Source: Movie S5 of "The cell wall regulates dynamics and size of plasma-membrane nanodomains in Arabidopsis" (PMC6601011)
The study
The authors image GFP-tagged membrane proteins in hypocotyl epidermal cells of living 5-day-old Arabidopsis thaliana seedlings, and test how drugs acting on the cytoskeleton or cell wall affect them.

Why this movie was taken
It is the cell wall drug test for two functional proteins, each expressed from its own promoter. TIRF microscopy, used for single particle tracking, shows GFP signal (grey) at the cell surface. Six panels. Top row: the pathogen receptor FLS2-GFP; bottom row: the auxin transporter PIN3-GFP. Columns, left to right: 1 h mock; 1 h 5 µM DCB, which inhibits cellulose synthesis; 1 h 50 µM EGCG, which inhibits pectin methylesterase and so alters pectin methylation. The magenta lines, absent in the first frame and present in the last, are presumably the tracks of detected particles; the labels do not say. No clock or scale bar is visible in the frames supplied; related figure panels show particles followed over 60 s, but the movie's time base is not stated.

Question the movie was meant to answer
How do FLS2-GFP and PIN3-GFP particles behave in the membrane with and without each cell wall drug?

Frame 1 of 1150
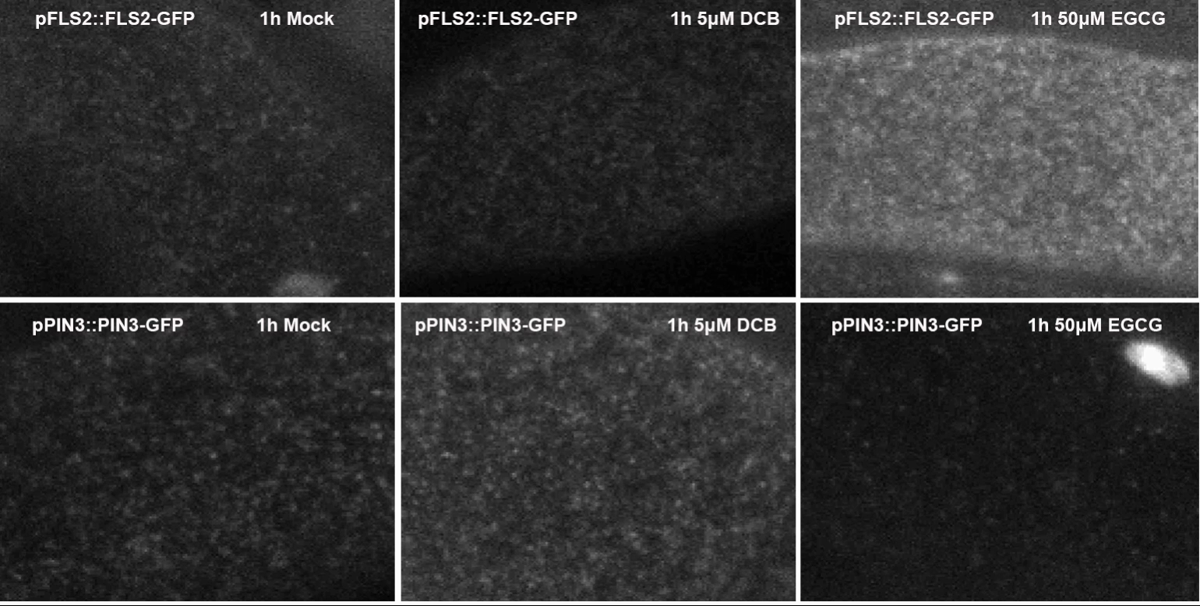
The outer plasma membrane of hypocotyl epidermal cells carries two proteins with different jobs, pressed by turgor against a wall of cellulose fibrils in a pectin-rich matrix. FLS2 is a receptor kinase that spans the membrane once and senses bacterial flagellin with its extracellular domain; PIN3 is a multi-pass carrier that exports auxin and has little mass outside the membrane. Both can diffuse laterally, but earlier work suggests the wall restrains many plant membrane proteins [PMC3865442]. The experiment asks whether that restraint depends on new cellulose, which DCB blocks, or on pectin methylation, which EGCG should keep high by inhibiting the demethylating enzyme.

After an hour of treatment, both proteins still populate the surface in every panel, as many small spots rather than an even sheet; each spot may hold several molecules. The PIN3 cell labelled DCB is the same recording that the paper's other movies present as untreated or mock, so neither it nor the PIN3 cell labelled mock here can be taken as a secure treatment. FLS2 looks dense under EGCG and PIN3 sparse, but differences in expression, illumination or display scaling could explain this. The signal fades where the curved cell surface probably leaves the thin TIRF layer. The intense oval body in the PIN3 EGCG cell is far larger than a particle, perhaps an autofluorescent plastid lying just beneath the membrane. One frame cannot show mobility, so any drug effect on movement remains open.

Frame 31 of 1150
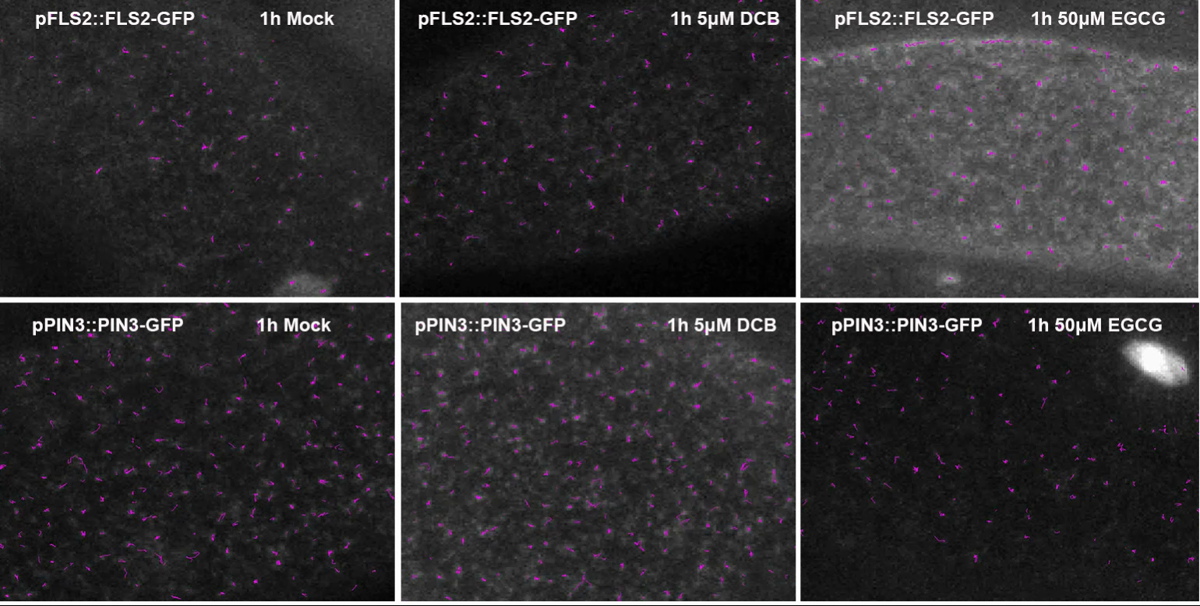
FLS2 and PIN3 particles stay close to where they are first detected over this short interval, as expected if something restrains free diffusion. In every panel the newly drawn tracks are short, separate and without a common direction, so there is no sign of sustained transport along the membrane. The FLS2 mock cell shows this most strongly, so the restraint does not need a drug.

FLS2 in mock leaves the most compact tracks. PIN3 tracks of the same age, many of them small streaks or hooks, span roughly a third more membrane in the cell labelled mock, and FLS2 under EGCG spans roughly a quarter more than FLS2 in mock. This could mean that PIN3, and FLS2 when pectin methylation is altered, explore slightly more membrane, but crowding and localisation error could produce part of the difference over so short a time.

The FLS2 signal under EGCG fades noticeably, probably because GFP bleaches rather than because the cell removes its receptor. Track number mostly reflects how many spots the software can follow, and a track on the large oval body shows that not every detection is a membrane particle. Neither drug sends either protein on long excursions so far.

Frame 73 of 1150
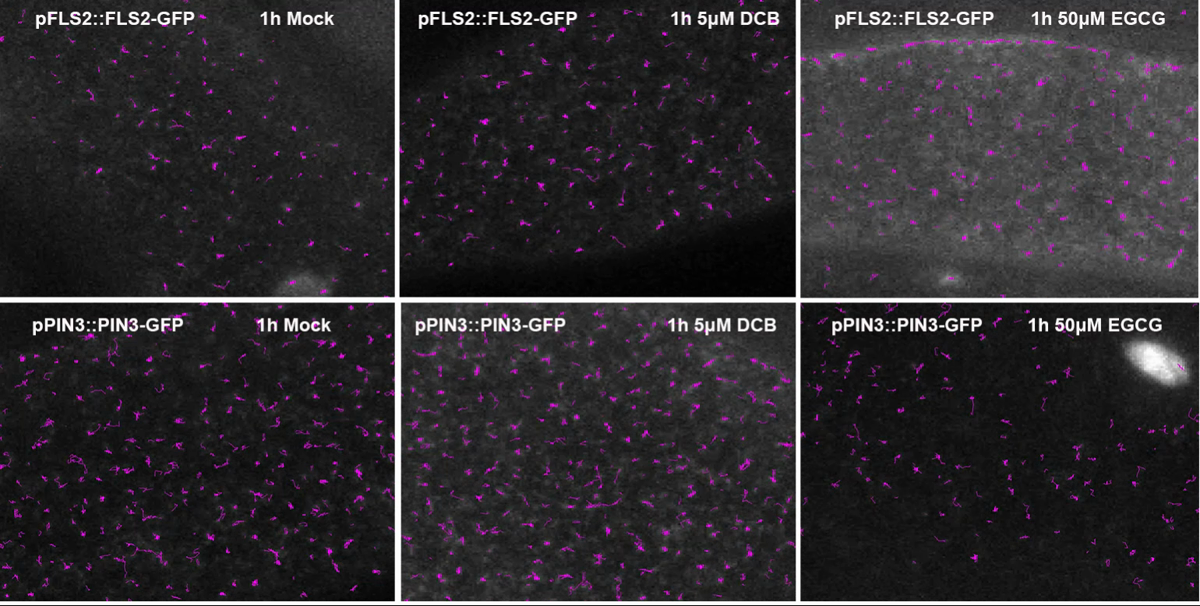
FLS2 and PIN3 particles keep jostling within small patches of membrane rather than spreading out. Observation time has more than doubled, yet many tracks have thickened into knots around their starting points, as expected if particles repeatedly revisit the same spots. Slow diffusion, confinement by the wall, or both could produce this.

PIN3 is more exploratory than FLS2 in mock: its winding and hooked tracks span about 30 percent more membrane than FLS2 mock tracks of equal age. All three PIN3 cells show similar spread, so EGCG has no evident effect on PIN3. In the PIN3 cell labelled DCB, whose treatment is uncertain, one track lengthens steadily to one side and is probably a single mobile particle, although in such a crowded membrane the software may also have joined neighbours. FLS2 under EGCG is looser than in mock, with streaks among its knots, so not every receptor is equally held there.

GFP signal drops further in every cell, by similar fractions in FLS2 under EGCG and in the PIN3 cells labelled mock and DCB. The large oval body dims too while staying in place, which favours bleaching over protein removal. Neither drug yet shows a clear release of either protein.

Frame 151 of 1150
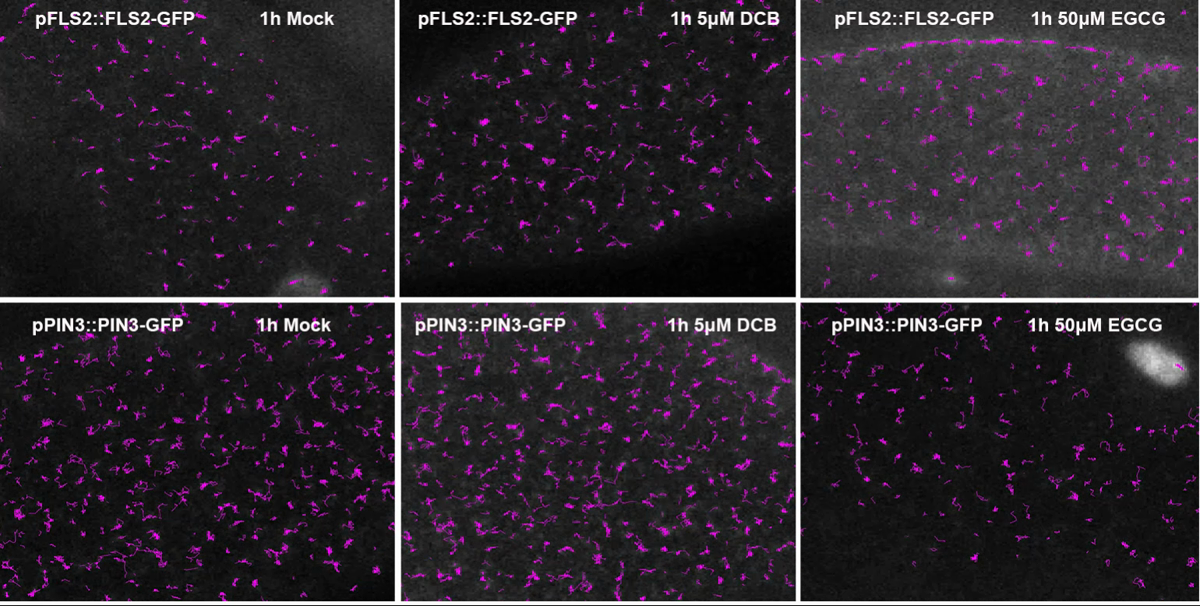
FLS2 and PIN3 particles remain local: observation time has doubled again, yet most established knots thicken where they were instead of lengthening into paths across the cell. A particle diffusing freely should spread further with time, so this strengthens the case for restraint, although short tracks or loss of the spot to bleaching would also limit spread.

PIN3 still wanders more than FLS2 in mock, and new curved tracks under EGCG show that some PIN3 particles keep exploring there. FLS2 now leaves larger, more branched tracks under both drugs than in mock: tracks of equal age span about 15 percent more membrane under DCB and about 20 percent more under EGCG. Less new cellulose, or altered pectin, might loosen its restraint. The mock tracks are not small merely because they end early, since tracks that are still growing show the same order. Only one cell per condition is shown, so differences between cells could still explain it.

Earlier tracks remain drawn as new ones join them, so the growing density does not mean that the cell is delivering more protein. GFP dims further, as does the stationary oval body.

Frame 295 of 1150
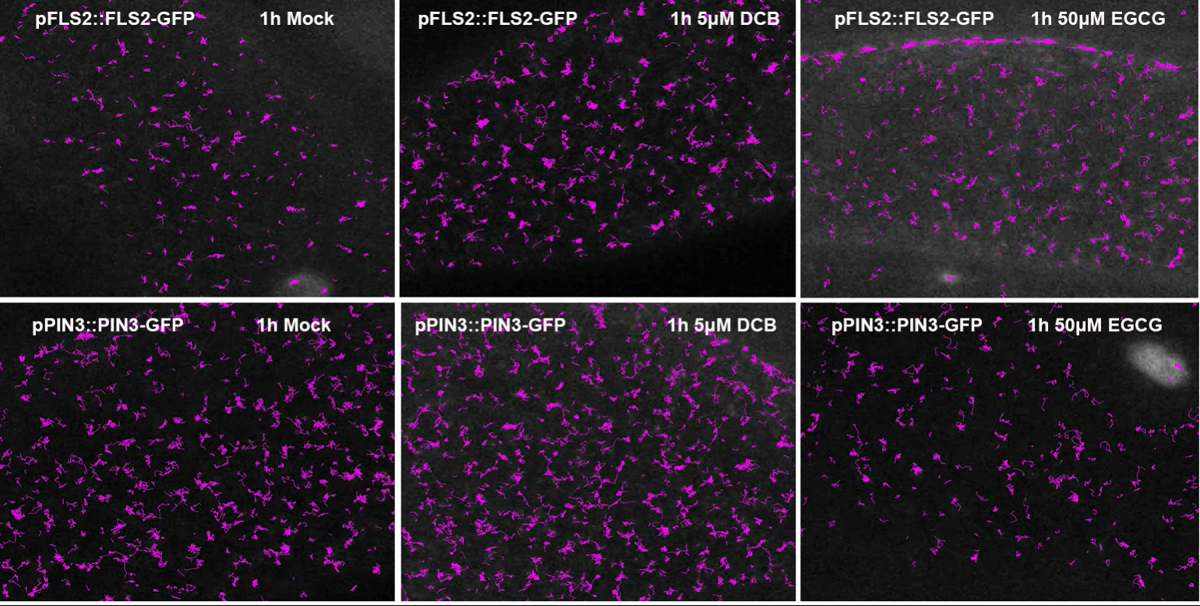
FLS2 and PIN3 keep moving mostly locally, with no shared direction appearing in any cell. Many older tracks, including the hooked PIN3 tracks near the oval body under EGCG, have not changed shape since the last note. Those particles have probably bleached, left the thin TIRF layer or been lost by the software. This weakens my earlier argument that restraint is clearer because observation time doubled: the movie runs on, but each particle may be followed only briefly.

FLS2 under EGCG shows the clearest change. New tracks had dwindled there, then FLS2 spots, the cell edge and the compact body near the lower edge all sharpened together around frame 220, and new tracks appeared three to four times faster. A whole cell sharpening within a few frames is best explained by a focus shift, so this burst shows spots becoming detectable again rather than receptors being delivered or released.

FLS2 under DCB still leaves bulkier tracks than in mock, although overlap between neighbouring particles now adds to this. Under EGCG, FLS2 tracks form an almost continuous row along the cell's curved edge, probably because the membrane there is seen nearly edge-on, rather than because receptors travel along it. PIN3 still wanders in all three cells. Neither drug visibly releases either protein into long-range movement.

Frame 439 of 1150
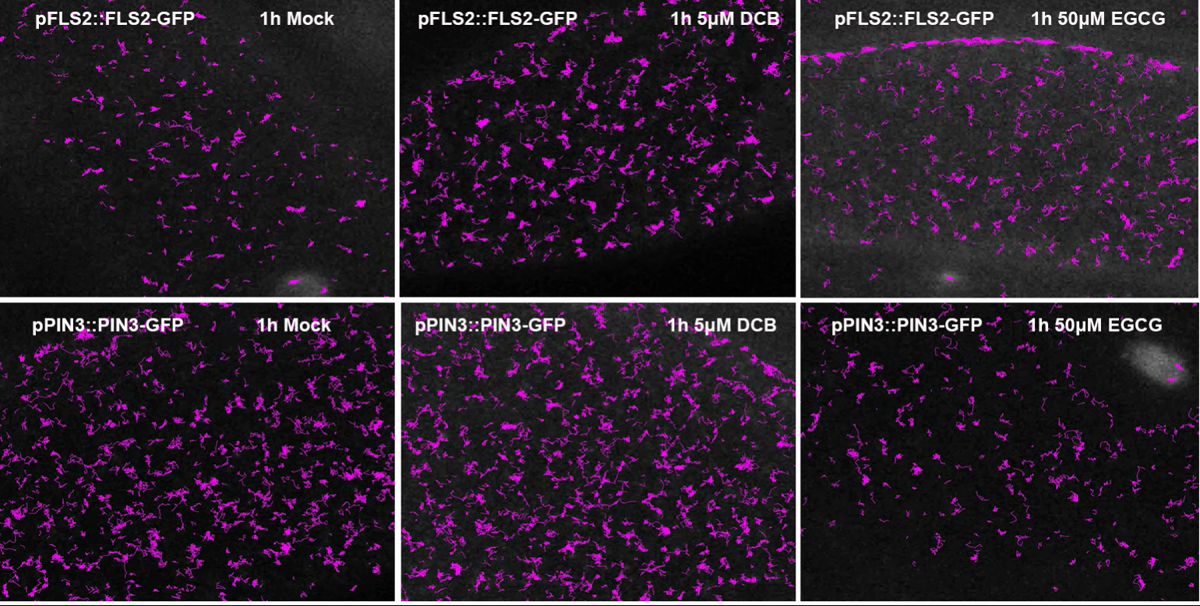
FLS2 and PIN3 still move mostly locally, and neither protein shows a release under DCB or EGCG. Many tracks keep the shape they had in the last note, including the PIN3 hooks under EGCG, but unchanged tracks should not be read as particles held still, because bleaching removes particles from view.

PIN3 in the cell labelled mock breaks the slow decline. Around frame 337 its spots become more distinct and new tracks abruptly appear more than three times faster, probably because the membrane came into better focus. Among them, one bright PIN3 particle appears to make a fast run: between about frames 367 and 383 its track leaves a knot, runs nearly straight across open membrane and reaches another knot several typical knot widths away. It could be an unusually free PIN3 particle or a vesicle carried just beneath the membrane, unless the software joined separate spots. Either way, most of its neighbours stay local.

FLS2 under DCB also gains many tracks, and FLS2 under EGCG includes branched and winding tracks among its knots.

The oval body in the PIN3 EGCG cell keeps dimming, but its outline also softens and one end fades most. I called it stationary; a slight tilt or drift out of the TIRF layer is possible, as for a plastid nudged by cytoplasm. One of the two tracks on it lengthens, which probably follows texture within that body rather than PIN3 in the membrane.

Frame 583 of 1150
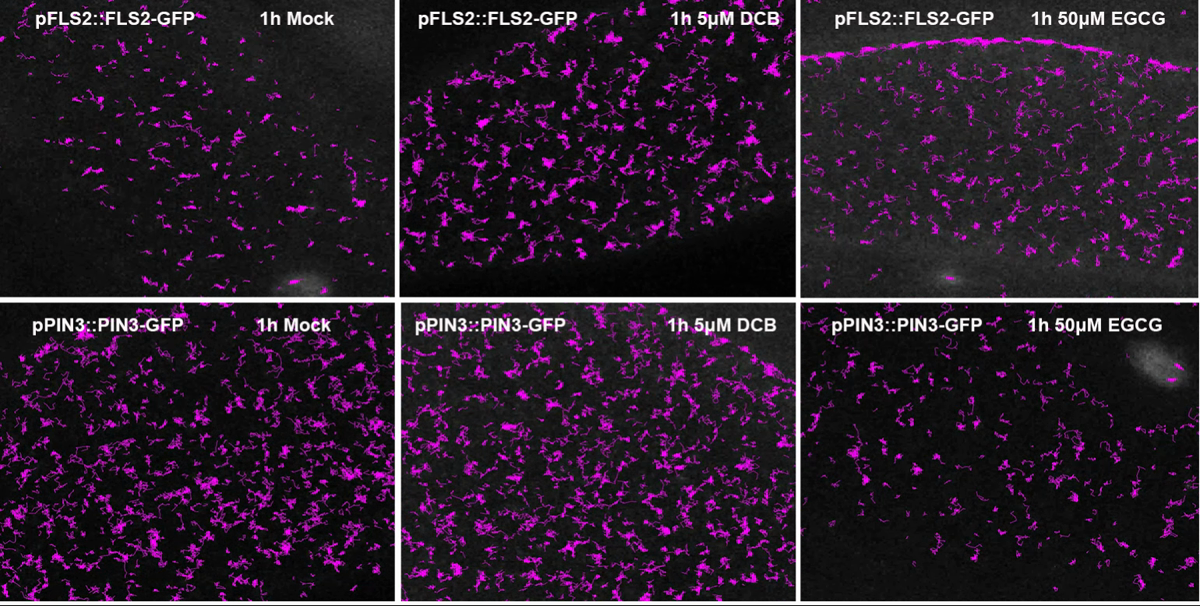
FLS2 in the mock cell shows a rare exception to local movement. Between about frames 475 and 580, a bright FLS2 spot travels along one flank of the cell, laying down a single continuous track behind it. It pauses and kinks but keeps advancing the same way, and ends roughly six times farther from its start than a typical FLS2 knot is wide. Brownian wandering rarely holds one direction for so long, so this is probably an FLS2-carrying vesicle moved just beneath the membrane, or a cluster sliding along a curved border. It happens without a drug, so it is no evidence for wall loosening.

Otherwise FLS2 and PIN3 move only locally, and neither drug releases them: most tracks in the six cells keep the shapes they had in the last note. PIN3 is still gaining small tracks in the crowded cells labelled mock and DCB, and FLS2 under DCB gains many too, so some particles remain traceable despite bleaching.

Under EGCG, a small hook forms beside the oval body's dim end, while the two tracks on the body stay almost unchanged. The body itself dims slightly but does not clearly move further, so bleaching alone could explain this interval, and my suggested tilt or drift gains no support.

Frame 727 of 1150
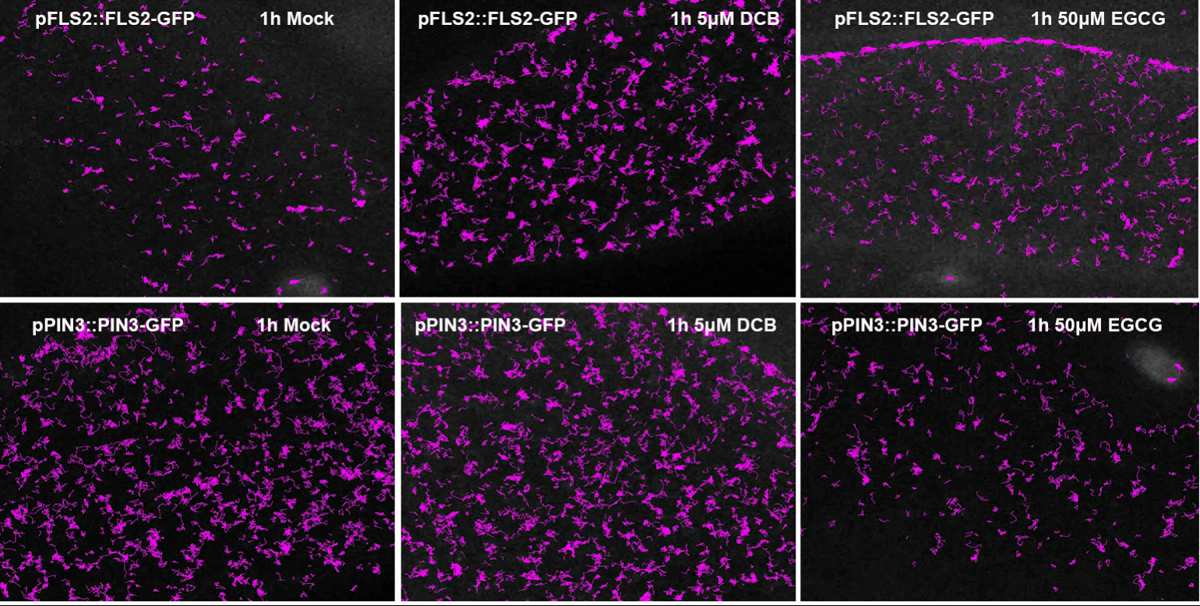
PIN3 and FLS2 still move only locally, and neither drug visibly releases them: most tracks in all six cells keep their shapes, with scattered additions such as a short angled PIN3 track under EGCG. FLS2 under EGCG has nearly stopped gaining new tracks. Its spots may be bleached, or the membrane may have drifted out of focus, so this stability says little about how long any one particle stays held.

PIN3 in the cell labelled mock is the exception. One small area near the cell's upper region, which has been collecting tracks since early in the movie, fills with a tangle of fine, overlapping tracks, mostly in the second half of the interval. This could be a local group of newly detectable PIN3 particles, or a faint organelle or noise beneath the membrane producing repeated false detections; its confinement to one patch argues against a general change in PIN3 mobility.

The oval body in the PIN3 EGCG cell dims again, and one track now curves around its end toward the other. That path hugs the body, supporting my view that these detections do not follow membrane PIN3.

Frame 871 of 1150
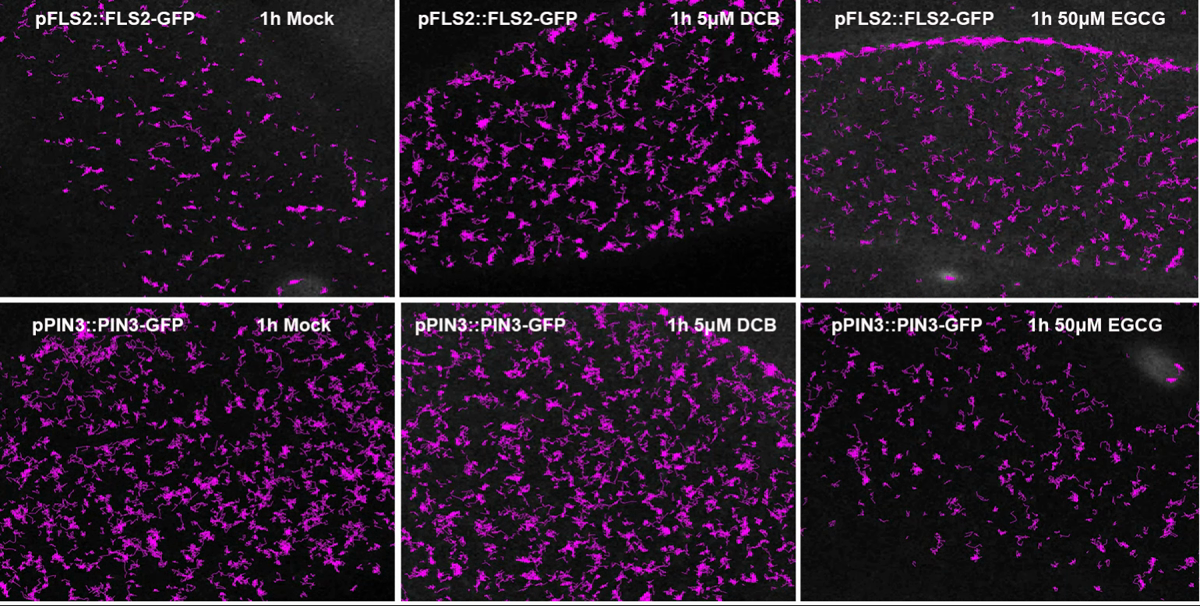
FLS2 under EGCG comes back into view abruptly. Around frame 803, the compact body near the cell's lower edge brightens within about ten frames and stays brighter. In the same moment both cell edges and scattered FLS2 spots sharpen, while the mean membrane signal does not rise. New FLS2 tracks, which had almost ceased, then appear roughly eight times faster for the rest of the interval. One organelle moving would not change spots across the whole cell, so the specimen or the focus probably shifted. The burst shows that many FLS2 particles had survived bleaching and were merely not being detected; it does not show that EGCG released or delivered receptor.

These new FLS2 tracks are again short and local. FLS2 and PIN3 show no release in the other cells, where most tracks keep their shapes. FLS2 under DCB still adds some tracks, and the PIN3 tangle in the cell labelled mock grows at about half its previous pace.

The oval body in the PIN3 EGCG cell and the body at the edge of the FLS2 mock cell dim, through bleaching, retreat from the surface, or both. One end of the oval body fades most, which revives my suggested tilt without proving it.

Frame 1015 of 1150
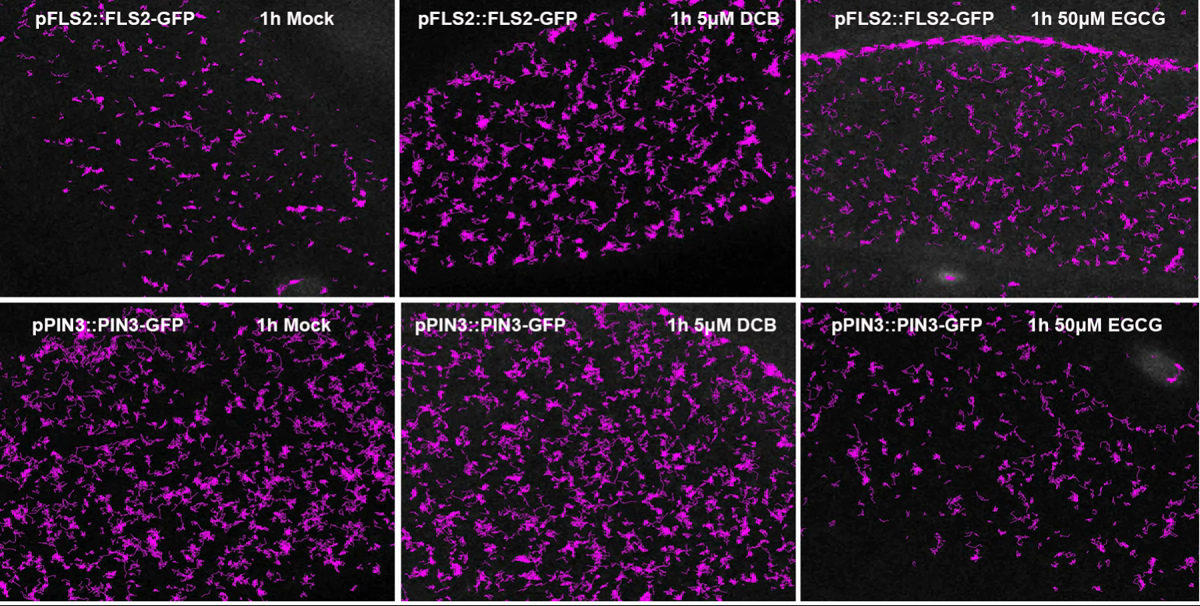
PIN3 under EGCG shows one mobile particle. Between about frames 911 and 943, a bright PIN3 spot appears at one end of a gap in the curved row of tracks below the oval body and advances along it until its track meets the row beyond. Its path is kinked but keeps one direction over about three times the span of a typical knot. The rest of the row is short, separate tracks, so the row itself more likely marks the cell's edge, or the limit of membrane within the TIRF layer, as I suggested for FLS2 under EGCG; this particle may have been guided by that border, or may be a vesicle beneath it. The oval body lies beyond the row, so it may belong to a neighbouring cell or to deeper cytoplasm. It dims further.

FLS2 under EGCG keeps adding short local tracks across the whole cell, over a tenth more track area in this interval. The sharper view gained in the last interval therefore lasts, as does the brightness of the compact body near the lower edge. In the FLS2 mock and DCB cells and the other PIN3 cells, nearly all tracks keep their shapes, as expected with few traceable particles left. Neither drug visibly releases either protein.

